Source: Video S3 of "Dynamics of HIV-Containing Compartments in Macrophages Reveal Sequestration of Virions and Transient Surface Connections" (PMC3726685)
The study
The authors infect primary human macrophages, derived from blood monocytes, with HIV-1 carrying GFP inside the structural protein Gag, and use live imaging and electron microscopy to study the internal virus-containing compartments (VCCs) of these cells.

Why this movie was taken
It is a fluorescence recovery after photobleaching (FRAP) test on part of a VCC. A living macrophage, infected for 4 days with HIV Gag-iGFP ΔEnv (no Env made), is filmed by spinning disk confocal microscopy. Single greyscale panel; the signal is Gag-iGFP. Images were taken every 1 s for 5 s, then part of the VCC was bleached for 20 ms at maximum laser power, then every 500 ms for 30 s and every 10 s for 5 min, so playback is not uniform in time. An arrow may mark the target, and the movie may pause, just before bleaching. The printed clock runs from 00:00.000 to 05:31.895 (min:s). Scale bar probably 5 µm, as in the matching figure.

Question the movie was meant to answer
How does Gag-iGFP fluorescence in the bleached part of the compartment behave over the following minutes, compared with the rest of the cell?

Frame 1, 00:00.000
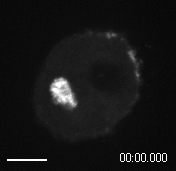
This macrophage, infected for four days, is making HIV-1 Gag, the structural protein that is synthesised in the cytosol, binds membrane through its myristoylated matrix domain and multimerises into budding particles. Gag-iGFP reports all of these pools. Soluble Gag probably accounts for the dim haze through the cytoplasm, which is weaker over a rounded area that is most likely the nucleus. Patches along one stretch of the cell edge suggest Gag assembling, or particles held, at the surface.

By far the most Gag is concentrated in one virus-containing compartment (VCC) on the other side of the nucleus, about 4 µm long if the bar is 5 µm. In other work, VCCs are membrane-bound spaces, often connected to the plasma membrane, that hold budded virions and carry assembling Gag on their membranes. The uneven, mottled interior fits densely packed virus and folded membranes, though single particles are not resolved here.

Bleaching part of the VCC will test whether this Gag is mobile. Virions moving within a shared lumen should refill the area at the expense of its neighbours; cytosolic Gag joining new assembly would restore it more gradually; trapped particles and fixed lattices would leave it dark. For now the compartment is intact, giving the pre-bleach baseline.

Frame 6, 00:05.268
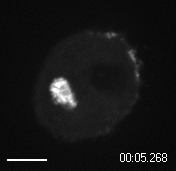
The VCC holds its Gag in a nearly fixed arrangement over these five seconds. Its outline, tapered end and main bright and dim patches persist, with only slight differences in texture, and no bleached area is visible yet. This stability is informative: a free particle of virion size (roughly 0.12-0.15 µm) in watery fluid could diffuse several micrometres in this time, so a loose suspension should constantly reshuffle its density. The lasting mottling suggests that the contents are crowded, tethered or partitioned by folded membranes. It does not prove that they are immobile, because fluorescent virions could swap places within a pattern set by the membranes, an exchange that only bleaching would expose.

The Gag patches at the cell edge also stay in place, as expected for assembly sites or retained particles. Neither they nor the VCC dims clearly, so imaging itself costs little signal and the baseline is steady.

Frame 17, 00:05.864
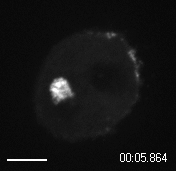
The laser pulse has destroyed the GFP fluorescence of the Gag in the tapered end of the VCC, roughly a third of its visible area. The compartment has not shrunk: bleached Gag and its particles should still be there, but dark, so any returning signal must come from fluorescent Gag moving in.

The rest of the VCC keeps its outline and mottled pattern, and its border with the bleached part is sharp. Less than 0.6 s has passed, yet virions diffusing freely in watery fluid could move a micrometre or more in that time, blurring the border and draining its bright side. Neither is obvious, which favours crowded, tethered or partitioned contents, though slower exchange remains possible.

The cytoplasm beside the bleached end also looks slightly darker, probably because the pulse bleached some soluble Gag there too. The surface Gag patches are unchanged, so they serve as an unbleached reference.

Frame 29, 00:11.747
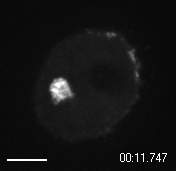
The cell's Gag is separating into a mobile cytosolic pool and a VCC pool that barely exchanges on this timescale. The darker zone in the cytoplasm beyond the bleached end refills about halfway within roughly a second and is level with the surrounding haze after about 4 s, as expected if soluble Gag-iGFP diffuses in from the rest of the cytosol. This supports the earlier suggestion that the pulse bleached soluble Gag there.

The bleached end of the VCC rises only by about as much as this haze, in step with it, and then stops. Its border stays sharp, and the unbleached part keeps its mottled pattern without visibly draining across it. Virions in a freely mixing lumen should have spread over this distance by now, so confined or tethered particles, assembled Gag lattices, or membranes partitioning the lumen fit better. Mobile Gag is available next to the compartment, but it is dilute, and building new particles takes minutes in other cells (PMC2766258), so slow recovery by assembly is not yet tested. The surface Gag patches also hold their places.

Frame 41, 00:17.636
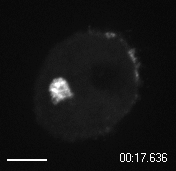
The VCC still does not exchange Gag visibly between its two parts, now about 12 s after the bleach. The tapered end stays about as dim as the surrounding cytosol, and the border shows no clear blurring or advance. If fluorescent particles had spread even about half a micrometre across it, the edge should have softened. As a rough estimate, that makes any bulk mixing at least a hundred times slower than free diffusion of virions in water.

The Gag inside the unbleached part is just as fixed. The compartment slides by less than 0.1 µm, and once that slide is allowed for, its bright and dim patches keep the same layout, with no more change than between successive images. Particles may still jiggle below the resolution of the microscope, but they do not change neighbourhoods. The cytosolic haze beside the bleached end remains even, so soluble Gag is available there, but no bright new assembly has appeared. The surface patches persist with only minor reshaping.

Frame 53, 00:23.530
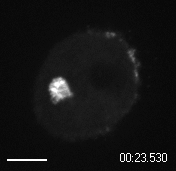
The VCC keeps its two parts separate: about 18 s after the bleach, its tapered end remains close to the level of the cytosolic haze, and the border neither softens nor advances clearly. The limit on bulk mixing therefore tightens slightly.

Inside the unbleached part, the Gag also holds its arrangement. The whole compartment slides by less than 0.1 µm, and apart from that slide the bright patches stay where they were relative to one another. This small motion carries the contents along as one body and brings no visible signal into the bleached region.

Such poor exchange has a plausible basis at two levels. GFP enclosed in a budded virion cannot leave it, so only movement of the whole particle could restore signal; in assembling buds, Gag-Gag contacts would probably hold the protein in place. This movie cannot distinguish these pools. The surface Gag patches also persist, with no clear new assembly.

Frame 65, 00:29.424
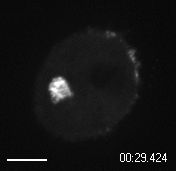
The VCC still does not refill its bleached end. About 24 s after the pulse, that region remains near the level of the cytosolic haze, and the border has neither softened nor advanced.

Within the unbleached part, the Gag patches stay in the same arrangement, including the narrow gap between two neighbouring patches near the rounded end. Since the bleach the compartment has slid by only about 0.15 µm as one body, and its internal pattern has changed very little. The contents thus behave like a packed or tethered mass rather than a stirred suspension, although particles could still tremble in place below the optical resolution.

The Gag patches and small spots at the cell edge keep their positions too, and none clearly brightens. Half a minute therefore rules out fast mixing, but is probably too short to test refilling by new particle assembly, which the coming minutes can address.

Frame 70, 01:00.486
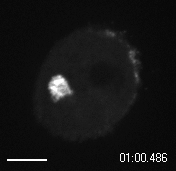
The VCC still fails to restore Gag to its bleached end, now about 55 s after the pulse. The whole fluorescent part drifts about 0.2 µm away from that end, its border, side projection and rounded end moving together, so this is movement of the compartment rather than exchange across the border. The nucleus and the nearest cell pole shift the same way by a similar amount, so slow movement of the cell, or of the cell in the field, probably carries the VCC along. By the same rough estimate, bulk mixing is now at least several hundred times slower than free virion diffusion, strengthening the case for tethered or partitioned contents.

The VCC, its bleached end and the cytosol all brighten together by several percent when imaging slows to every 10 s. GFP molecules returning from a reversible dark state (PMC4169462) would do this, so it is not Gag arriving in the bleached end. Two bright patches near the rounded end now look joined, though this brightening and a saturated display account for at least part of that.

At the cell surface, some Gag patches become more diffuse and small spots along the edge away from the VCC fade. A slight focus change or membrane movement could explain this, so it is not clear evidence of particle release. Mobile cytosolic Gag remains around the bleached end, yet assembly has produced no detectable refilling within a minute.

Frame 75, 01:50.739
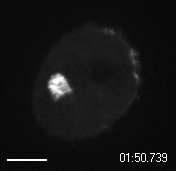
The VCC still keeps its bleached end dark, about 1 min 45 s after the pulse: that region stays near the cytosolic haze, and the border keeps its shape and sharpness. With no spread beyond about half a micrometre in this time, the same rough estimate makes bulk mixing at least a thousand times slower than free virion diffusion. Even slow seepage of particles through a shared lumen is now hard to reconcile, unless only a small fraction moves.

The fluorescent part drifts another 0.2 µm or so in the same direction, border and side projection together, and the macrophage moves with it. The pole toward which the VCC drifts pushes out by about 0.4 µm, the edge beyond the bleached end draws in by about 0.2 µm, and the nucleus shifts the same way by about 0.3 µm. The VCC is therefore probably carried as a coherent mass by the moving cell body, although drift of the field could add to this; no force acting on the VCC alone is needed. Its bright patches reshape only modestly.

The surface Gag patches persist with small changes in texture. In other cells, a single particle takes about 8-9 min to reach 90% of its Gag (PMC2766258), so little refilling by that route is expected yet.

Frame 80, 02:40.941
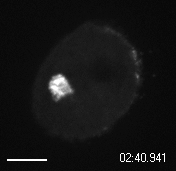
The VCC still keeps its bleached and unbleached Gag apart, about 2 min 35 s after the pulse. The border stays sharp and the bleached end remains near the cytosolic haze, so any mobile fraction must be small or very slow.

The compartment's drift has now partly reversed: the fluorescent part moves about 0.15 µm back toward the bleached end, with border, projection and inner pattern travelling together. This is displacement of the whole mass, not Gag refilling the area. The cell pole meanwhile keeps advancing, by about 0.2 µm, and the edge running from it along the VCC side becomes straighter, so the VCC is not rigidly coupled to the cell outline. The Gag inside does not rearrange: the bright masses and the dim cleft between them, present since the bleach, stay in place relative to one another.

At the surface, the Gag patch near the advancing pole becomes a thin, faint line and loses most of its signal in this plane. The cytosol and VCC do not dim, so imaging bleaching is not the cause. Spreading alone would conserve the signal along the edge, so the membrane carrying this Gag has probably moved out of focus; release is possible but not seen. Faint spots lie just outside the cell; one stays close to the edge over several images, fitting a particle held on a thin protrusion. Others are too brief to show release.

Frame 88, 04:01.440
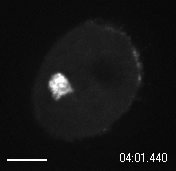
The VCC still holds Gag out of its bleached end almost four minutes after the pulse. That end stays close to the cytosolic haze and the border remains well defined, so bulk mixing by the same rough estimate is several thousand times slower than free virion diffusion. Particle assembly now also becomes a partial test: in other cells single particles form over several minutes, yet no distinct new Gag spots appear here. A few new buds could be too dim to see, so this argues only against rapid replacement.

Inside the unbleached part, the Gag now rearranges strongly for the first time. The dim cleft that had separated the bright masses since the bleach closes, one mass shrinks, and a new bright spot appears near the middle, while the outline changes little. Folding membranes or shifting particle clusters could do this over tens of seconds, though a change of focal plane could bring other layers of the compartment into view. Either way the pattern can change on a micrometre scale without delivering Gag across the border. The whole mass also shifts about 0.1-0.15 µm away from the bleached end, so the compartment seems to jostle back and forth.

At the nuclear side, the cell edge moves outward by about 0.1-0.3 µm with its Gag patches, and faint thin processes, probably filopodia, extend from it. The patches thus seem to stay with the membrane. The macrophage continues to lengthen slowly.

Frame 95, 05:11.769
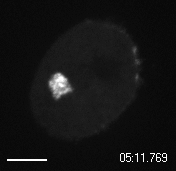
The VCC still withholds Gag from its bleached end just over five minutes after the pulse: that end stays near the cytosolic haze, with no distinct new spots. By the same rough estimate, bulk mixing is now close to ten thousand times slower than free virion diffusion. Rapid replacement by new assembly also becomes less likely, although slow or sparse budding could still be missed.

The unbleached part jitters by about 0.1 µm but ends almost in place. Its large bright mass breaks into smaller patches and it dims by roughly a tenth. The cytosol loses less, so cumulative bleaching alone would not explain all of it; local membrane or particle movement, or a change of focus, probably contributes. Transfer into the bleached end does not, because nothing brightens there.

The macrophage edge beside the nucleus draws in by about 0.15-0.3 µm, reversing its earlier advance, and the edge beyond the bleached end retracts further, by about 0.4 µm, while the opposite edge moves out by 0.1-0.15 µm. The cell is therefore shifting and reshaping as a whole. The strongest surface Gag patches move with the retracting edge, supporting their attachment to the membrane, whereas fainter ones nearby fade. The VCC does not follow this movement, so it is only loosely coupled to the cell edge.

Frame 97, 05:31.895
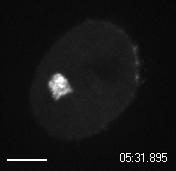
The VCC ends the recording with its two parts still separate, almost 5.5 minutes after the bleach. The signal in the tapered end above the cytosolic haze is about 3% of its value before the bleach, no higher than in the first seconds afterwards. Its border still follows the compartment's side projection, and the unbleached part shows no matching drain. The internal Gag pattern holds over these last 20 s, while the whole mass moves about 0.1 µm back toward the bleached end, continuing its small jostling without filling it.

Meanwhile soluble Gag evened out within seconds, so the lack of recovery belongs to the compartment rather than the protein generally. The best fit is virions trapped or tethered among folded membranes, together with stable Gag lattices; the movie cannot tell which dominates, and slow or sparse assembly could still be missed.

At the nuclear-side edge, surface Gag remains as a thin, beaded line. Faint spots lie just outside it, possibly particles on fine protrusions, but no release can be followed.

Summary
This infected macrophage keeps HIV-1 Gag in three places: a dilute cytosolic pool, patches at the cell edge, and one dense virus-containing compartment (VCC) beside the nucleus. In other work, VCCs hold budded virions and membranes carrying assembling Gag. From 00:00 to 00:05.268 the VCC's mottled pattern is nearly fixed. By 00:05.864 the laser has bleached its tapered end, roughly a third of its visible area, along with some adjacent cytosolic Gag. The cytosol refills halfway in about a second and evens out within about 4 s, as expected for diffusing soluble Gag. The bleached end, by contrast, stays near cytosolic level until 05:31.895, with a sharp border throughout.

The unbleached Gag keeps its arrangement almost unchanged for the first half minute, changes modestly up to about 02:40, and rearranges strongly after that. The whole mass drifts by up to half a micrometre without filling the dark end, at first together with the nucleus and the cell outline. The macrophage lengthens from about 15.5 to 16.4 µm, if the bar is 5 µm, and surface patches become thinner and fainter. Trapped or tethered virions, membrane partitions and stable Gag lattices probably combine to prevent exchange.

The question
Gag-iGFP in the bleached part of the VCC shows no measurable recovery over almost 5.5 minutes. The frames at 00:11.747, 00:29.424, 02:40.941 and 05:31.895 show this: the tapered end seen at 00:00.000 stays near the surrounding haze, never more than about 6% of its earlier signal above it, while the rest of the VCC remains bright, with no matching drain. The small rise in the first seconds follows the cytosol, and a step of several percent when imaging slows after 00:30 affects the whole cell, so it probably reflects reversible GFP dimming. Cytosolic Gag beside it recovers within seconds, as it does in the companion recording with a cytosolic bleach (Video S4). Surface patches persist but weaken.

The movie answers the question clearly for this cell: neither rapid particle mixing nor rapid replacement occurs. A lipid-binding probe refilled the membranes of similar compartments in uninfected macrophages with a half-time of about 3 s (PMC3751737), so slow exchange is not a general property of such compartments. New assembly is tested only partly, because a single particle takes about 8-9 min to reach 90% of its Gag in other cells (PMC2766258). The movie cannot separate trapped virions from assembled lattices, or exclude slow assembly.

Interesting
1. The VCC's unbleached Gag holds its pattern and then rearranges, most clearly between 02:40.941 and 05:11.769, yet sends nothing visible into the bleached end. Particles may be caged among flexing membranes. The pattern change is clear, but not its cause, since a change of focal plane could contribute. Three-dimensional imaging with a membrane marker, followed by electron microscopy of the same cell, would test this.

2. Surface Gag patches thin and fade; the one near the advancing cell pole loses most of its signal in this plane, chiefly between 00:30 and 02:40. The cytosol and VCC do not dim over that time, so bleaching by imaging is not the main cause. Movement of the membrane out of focus is likely, and release is only a guess. Whole-cell stacks, a plasma membrane marker and single-particle tracking would help.

3. The VCC drifts as one mass, with the cell between 00:30 and 01:50 but not always afterwards. It may be held loosely by the cytoskeleton, with low to moderate confidence. In other work, blocking actin polymerisation dispersed these compartments into smaller ones (PMC3751737). Imaging actin and microtubules, then acutely disrupting each, would test this; repeating FRAP would show whether they also restrict exchange.

